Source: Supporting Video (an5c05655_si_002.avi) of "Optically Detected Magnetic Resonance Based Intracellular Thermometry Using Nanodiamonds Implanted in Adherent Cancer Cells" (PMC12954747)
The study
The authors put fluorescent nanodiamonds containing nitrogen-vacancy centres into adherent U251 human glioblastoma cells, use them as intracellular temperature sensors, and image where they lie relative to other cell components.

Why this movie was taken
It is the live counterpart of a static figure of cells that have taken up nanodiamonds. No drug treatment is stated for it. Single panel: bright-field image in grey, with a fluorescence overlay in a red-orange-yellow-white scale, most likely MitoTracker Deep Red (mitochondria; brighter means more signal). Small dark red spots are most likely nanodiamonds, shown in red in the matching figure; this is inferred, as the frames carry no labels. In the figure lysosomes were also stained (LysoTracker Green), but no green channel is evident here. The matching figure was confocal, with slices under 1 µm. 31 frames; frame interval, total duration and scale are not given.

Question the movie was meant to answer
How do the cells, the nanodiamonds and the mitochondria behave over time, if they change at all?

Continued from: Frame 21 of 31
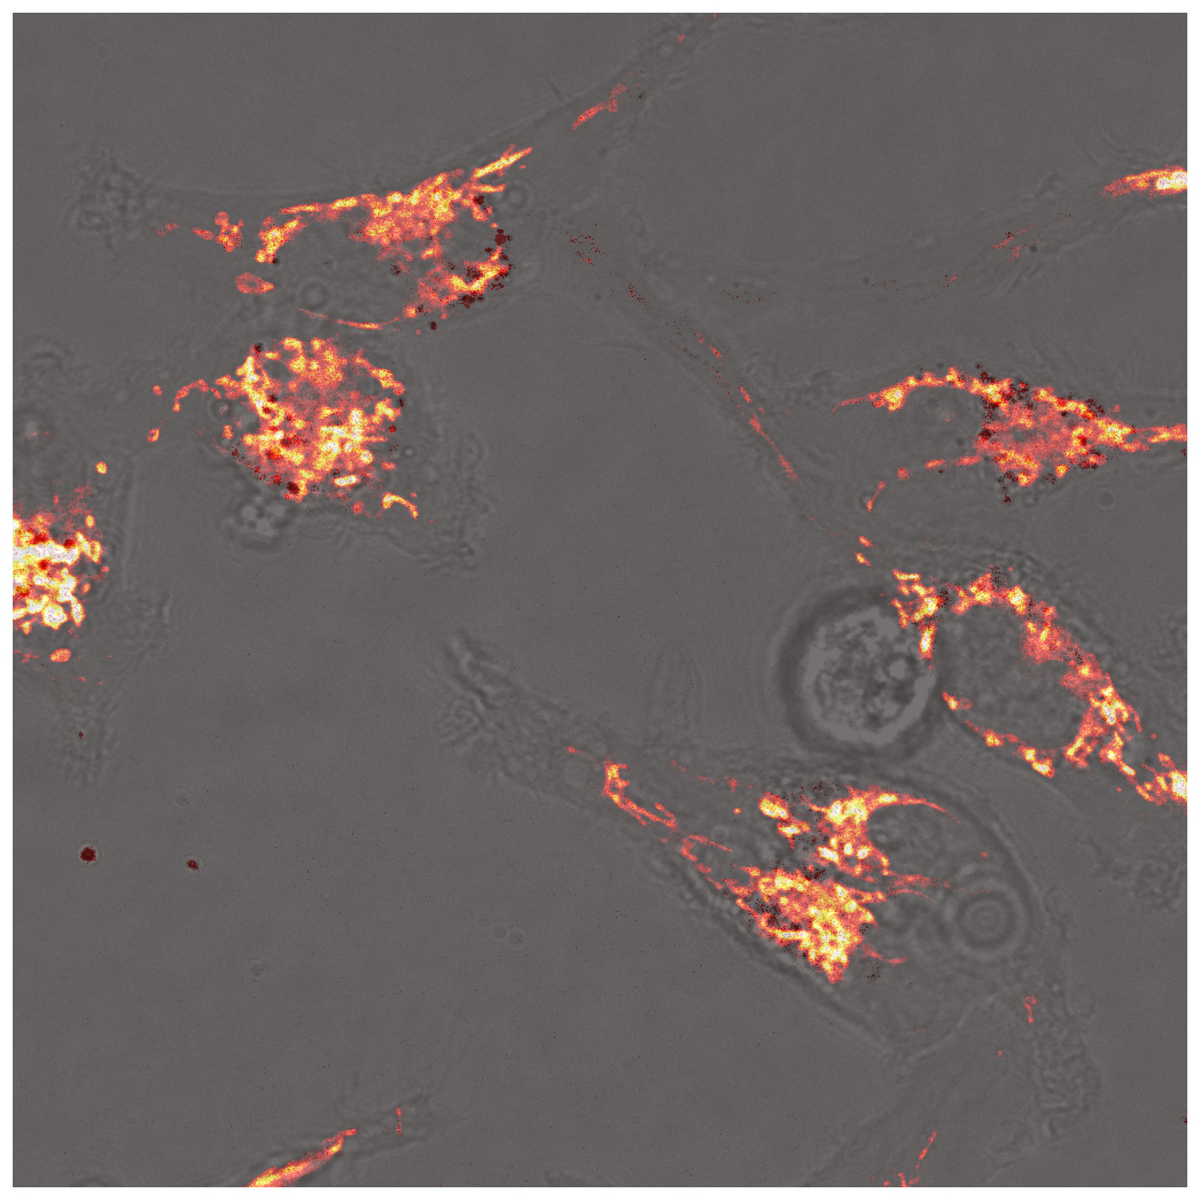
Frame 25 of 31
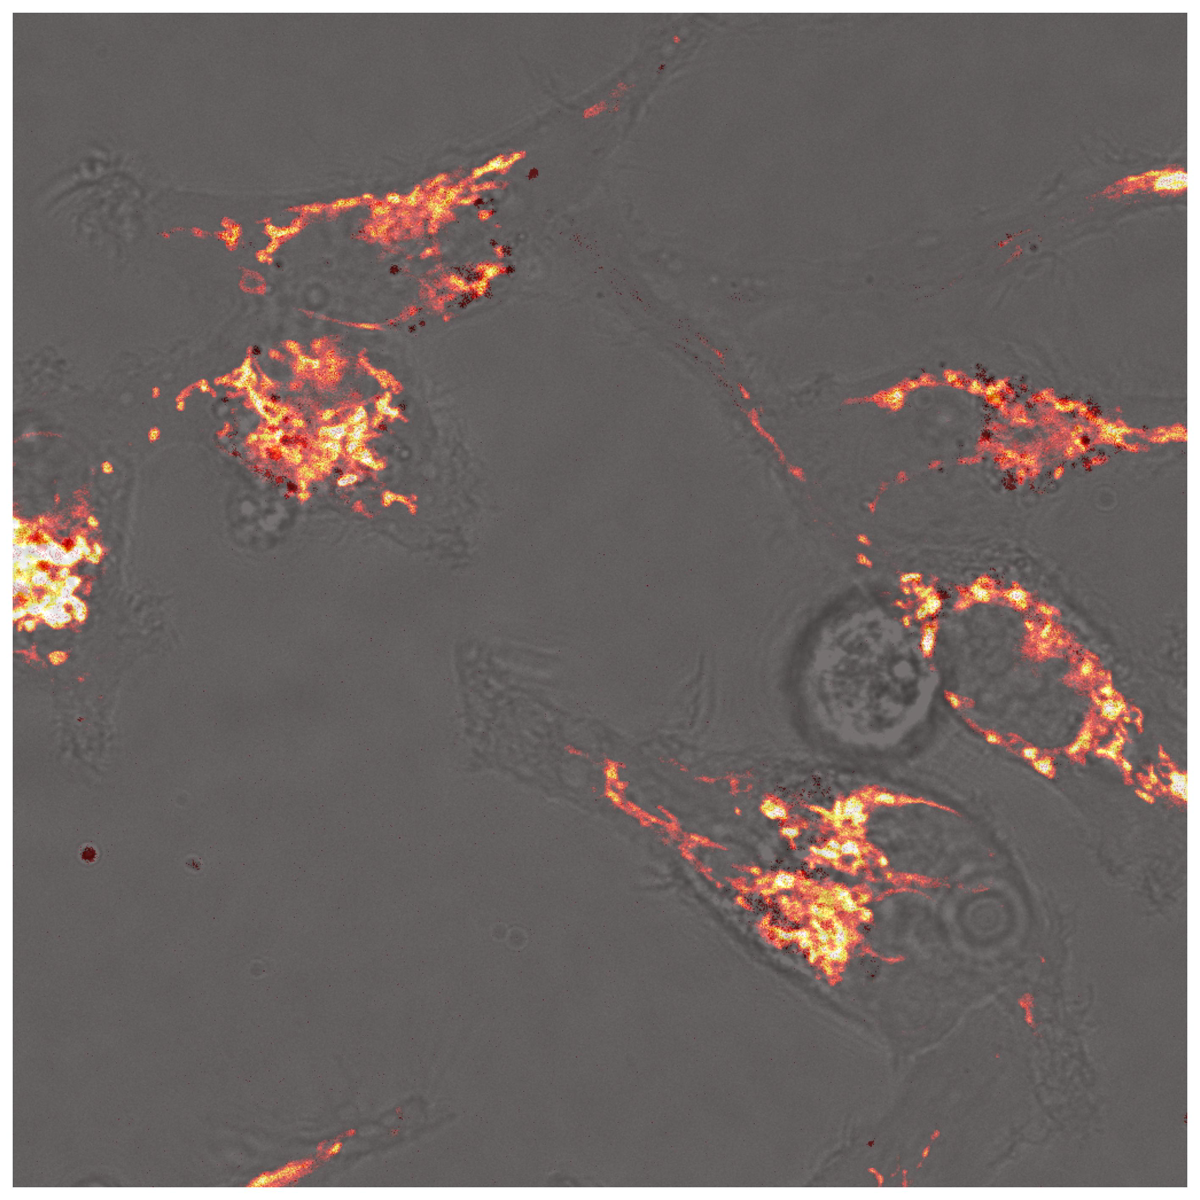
Two probable nanodiamonds now move enough to follow, in opposite senses. In the leftmost cell's protrusion, the particle that had paused creeps back toward the cell body between frames 21 and 25, although the protrusion's tip holds its place. In the elongated cell, a particle stays at the margin of the perinuclear cluster through about frame 23, lies just outside it at frame 24, and at frame 25 a particle lies at the base of the upper process, more than twice as far on. In neurons, nanodiamond-loaded endosomes alternate pauses with runs along microtubules [PMC9118757], and kinesin could give such a run here. However, a smaller particle already sat near that base from frame 22 and is not separate at frame 25, so exchange between particles is not excluded. Most others stay clustered.

Mitochondria keep changing shape reversibly. The elongated cell's flattened ring opens again, and the gap in the large cell's strand nearly closes, making lasting fission there less likely. The rounder cell's lower arc becomes branched, while its upper network thins. The elongated cell's signal falls to about half its start.

The large cell's tip fold spreads into a broad, ridged lamella, and curved folds return at the elongated cell's far end, consistent with continued actin turnover. The rounded cell still shows no division or respreading.

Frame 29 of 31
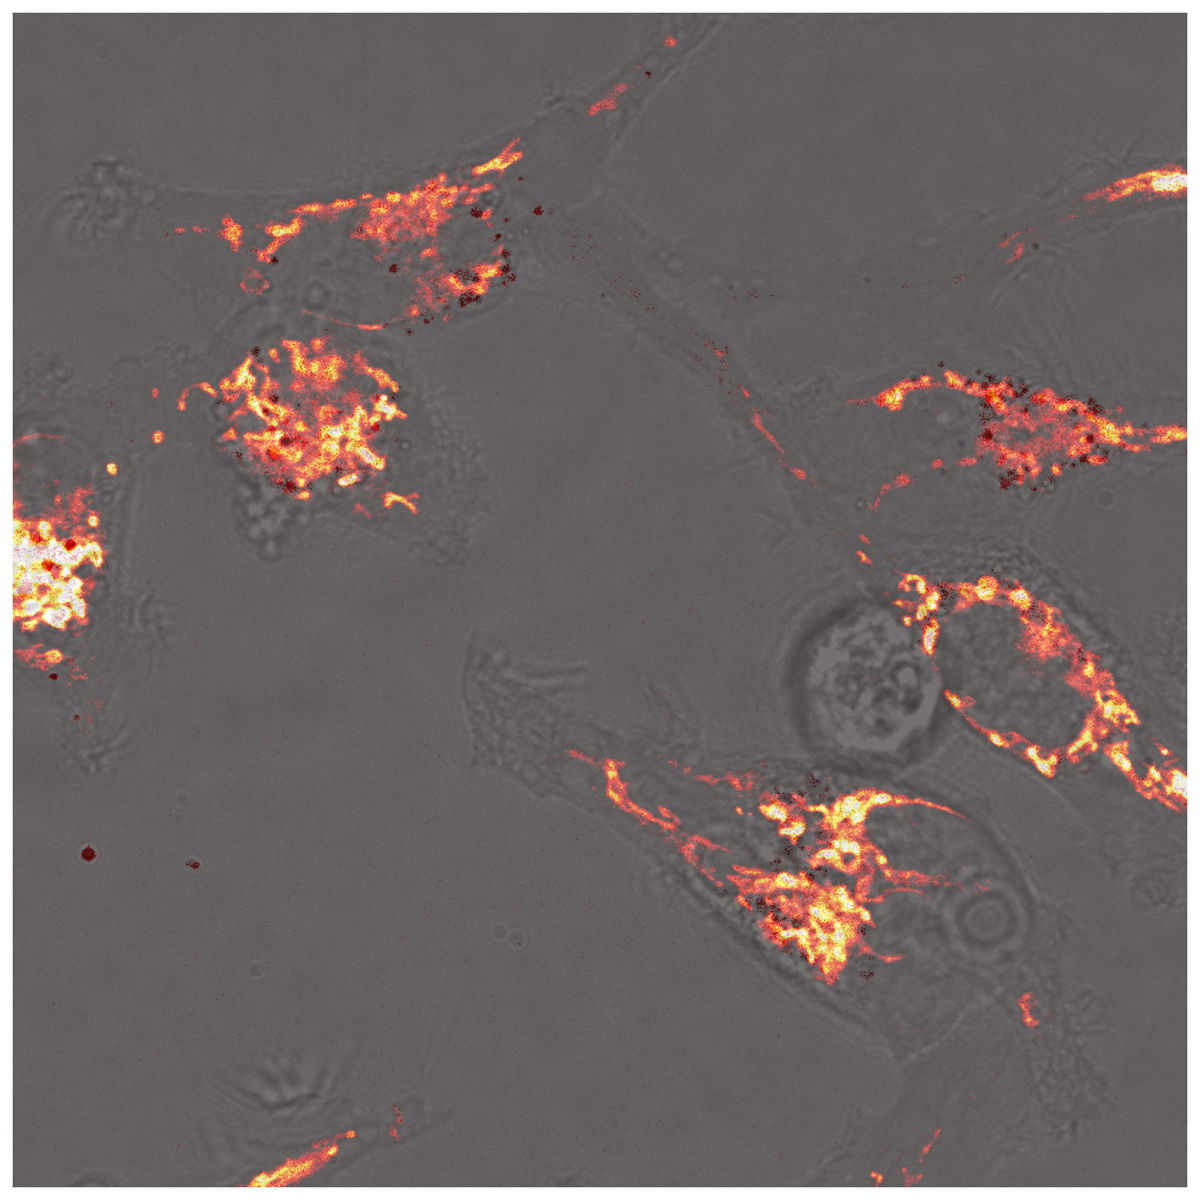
The elongated cell's separated nanodiamond does not carry on out along the upper process. From frame 26 it turns back, and in short successive steps with one sideways swing it undoes most of its last outward step. This supports a single particle-loaded vesicle over these frames, but weakens my earlier reading of kinesin-driven outward transport; changing motor engagement, a switch of microtubule track or confined wandering fits better. In the leftmost cell, another probable particle lies against a mitochondrial island below the main perinuclear mass at frame 28 and steps off it, away from the nucleus, at frame 29. Thin mitochondrial tubules also spread from that island into the same protrusion, by outward extension or by coming into the slice.

In the rounder cell, a thick mitochondrial strand breaks up into shorter-looking tubules from frame 26 onward. Fission is possible, but so is tilting out of the slice. The bulge of clear compartments beneath its body lengthens outward.

Actin-rich edges still turn over: the large cell's upright fold subsides, while curved ruffles build beside a mitochondria-filled process by frames 28–29. The rounded cell still shows no division or respreading, though it has slid by about a twentieth of its width toward its neighbour.

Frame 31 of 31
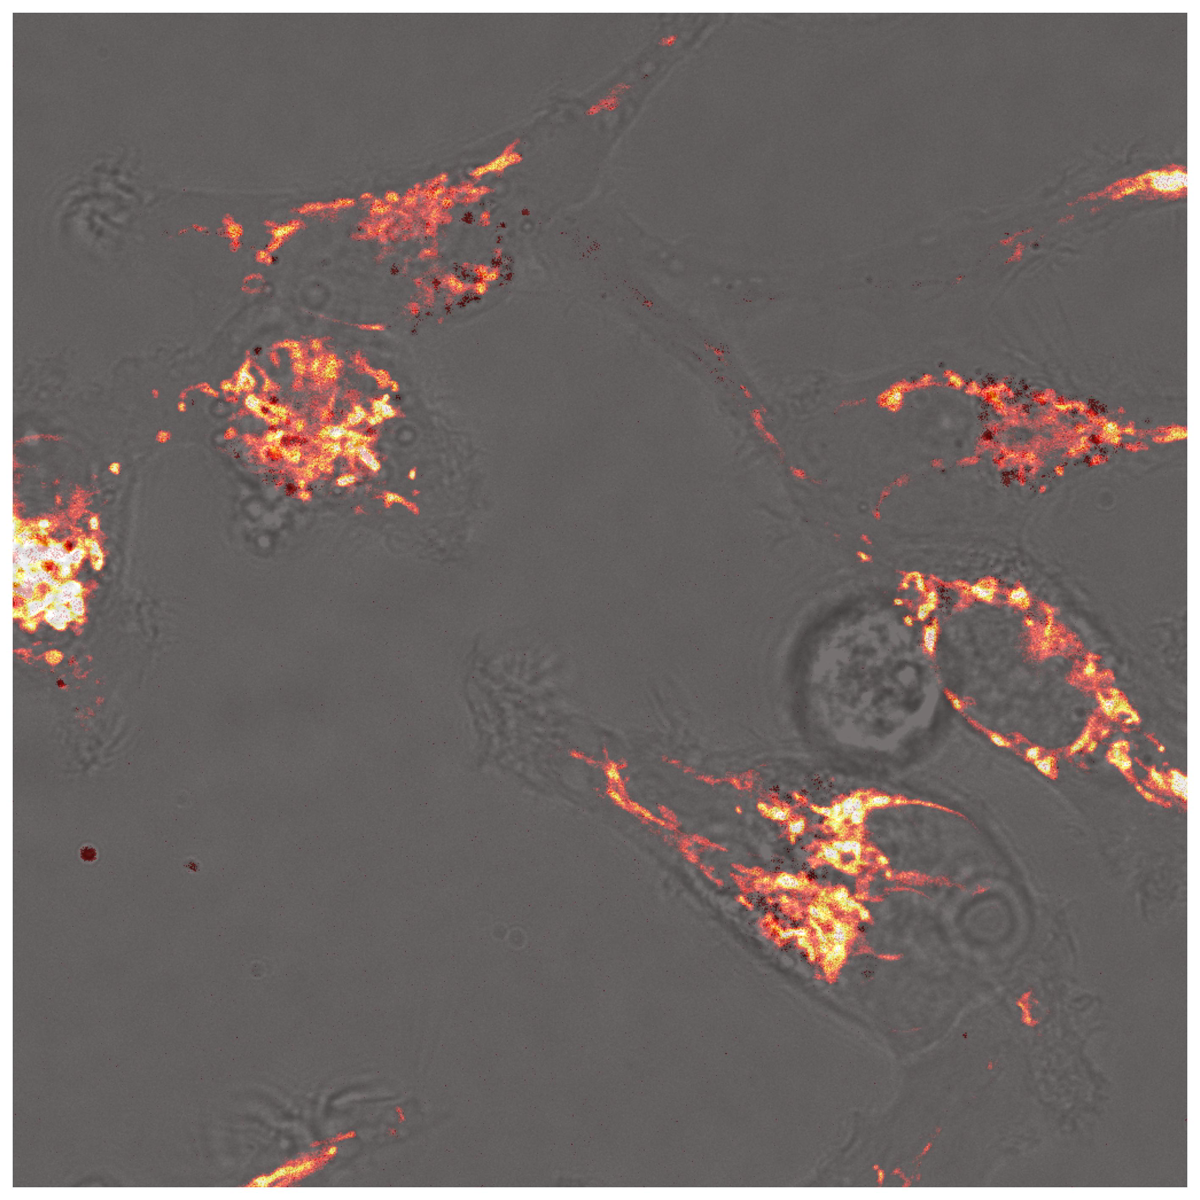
The cells end the movie attached, with mitochondria still perinuclear but far from uniform in signal: the elongated cell is down to little more than a third of its start and the two thin processes are almost empty, whereas the large cell and the cell beside the rounded one hold about twice theirs. A loss of staining common to all cells is therefore ruled out, but a fall in the elongated cell's polarisation is not. The elongated cell's separated nanodiamond steps back toward the cell body at frame 30 and then barely moves, which favours confined, back-and-forth vesicle motion over outward delivery. By contrast, the particle that left the leftmost cell's mitochondrial island at frame 29 shifts slightly farther out at frames 30 and 31. On the thin sheet beside the large cell's lower edge, a probable particle seen at frame 28 but not 29 shows again at frames 30 and 31, so it may move in and out of the slice.

In the rounder cell, a branched mitochondrial piece at the lower margin shortens and a separate dot appears beside it by frame 31. Fission could do this, but one frame cannot exclude tilting. The elongated cell's far end curls into a denser fold, while the ruffles beside the mitochondria-filled process broaden, so actin turnover probably continues. The rounded cell's fate stays unresolved.

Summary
These U251 cells stay attached throughout while rebuilding their edges and rearranging organelles locally. In other cells, actin assembly drives ruffling, and microtubule motors position mitochondria and endosomes. Both fit what appears here, though neither filament system is labelled. The large cell's tip changes from lamella to knob (frame 17) to ridged lamella (frame 25), while the separate mitochondria-filled process below it builds curved folds (9), flattens (13) and rebuilds them (29–31).

Mitochondria bend, reach outward and sometimes appear to separate, but none of the apparent fissions is secure. Staining shifts differently between cells: two thin processes lose most of theirs by frame 9, the elongated cell falls to little more than a third of its start by 31, and its process-bearing neighbour to about half, while the large cell and the cell beside the rounded one roughly double.

Probable nanodiamonds remain mainly perinuclear. One in the leftmost cell's protrusion can be followed from about 11 to 30 and creeps back toward the cell body. Another appears to leave the elongated cell's cluster around 24–25, then turns back from 26. Real times are unavailable because the frame interval is not given.

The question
The movie answers it partly. It clearly shows living cells that remain attached and keep ruffling (1, 9, 17, 25, 31). Most probable nanodiamonds stay near nuclei with local shifts, while two substrate particles hold position, so the shifts are not stage drift. A few particles make short followable movements (15–28 in the leftmost cell's protrusion, 25–31 in the elongated cell); others appear abruptly, so their routes are unknown. Mitochondria change shape and distribution, but thin slices prevent a firm distinction between transport, fission and movement out of focus. Without an untreated control, frame timing or a lysosome channel, the movie cannot show whether nanodiamonds affect the cells, how fast they travel or which compartment holds them.

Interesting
First, mitochondrial signal diverges between cells: the elongated cell fades while the large cell gains signal and extends tubules alongside its nucleus (1, 17, 31). Opposite trends in one field argue against simple bleaching, and the larger substrate particle keeps its size, which makes a large focus drift unlikely. Changed polarisation, redistribution or differences in cell height remain. An uncoupler reduces MitoTracker Deep Red staining [PMC8361836], so polarisation is a real candidate. The divergence is clear, its cause uncertain. Z-stacks with TMRM, a potential-independent mitochondrial protein and an uncoupler control would separate these.

Second, in the cell beside the rounded one, patchy mitochondria become a nearly continuous perinuclear ring (1, 17, 31). Elongation or perinuclear gathering could do this, as could settling into focus. I am moderately sure of the arrangement, not the mechanism. Photoactivated matrix GFP would reveal fusion; volumetric tracking would reveal movement.

Third, the rounder cell carries a bulge of clear compartments that changes shape and elongates (1, 21, 31). It could be vacuoles, macropinosomes or small blebs; its identity is unknown. Fluorescent dextran, a membrane dye and annexin V would distinguish these, with nanodiamond-free cells as controls.

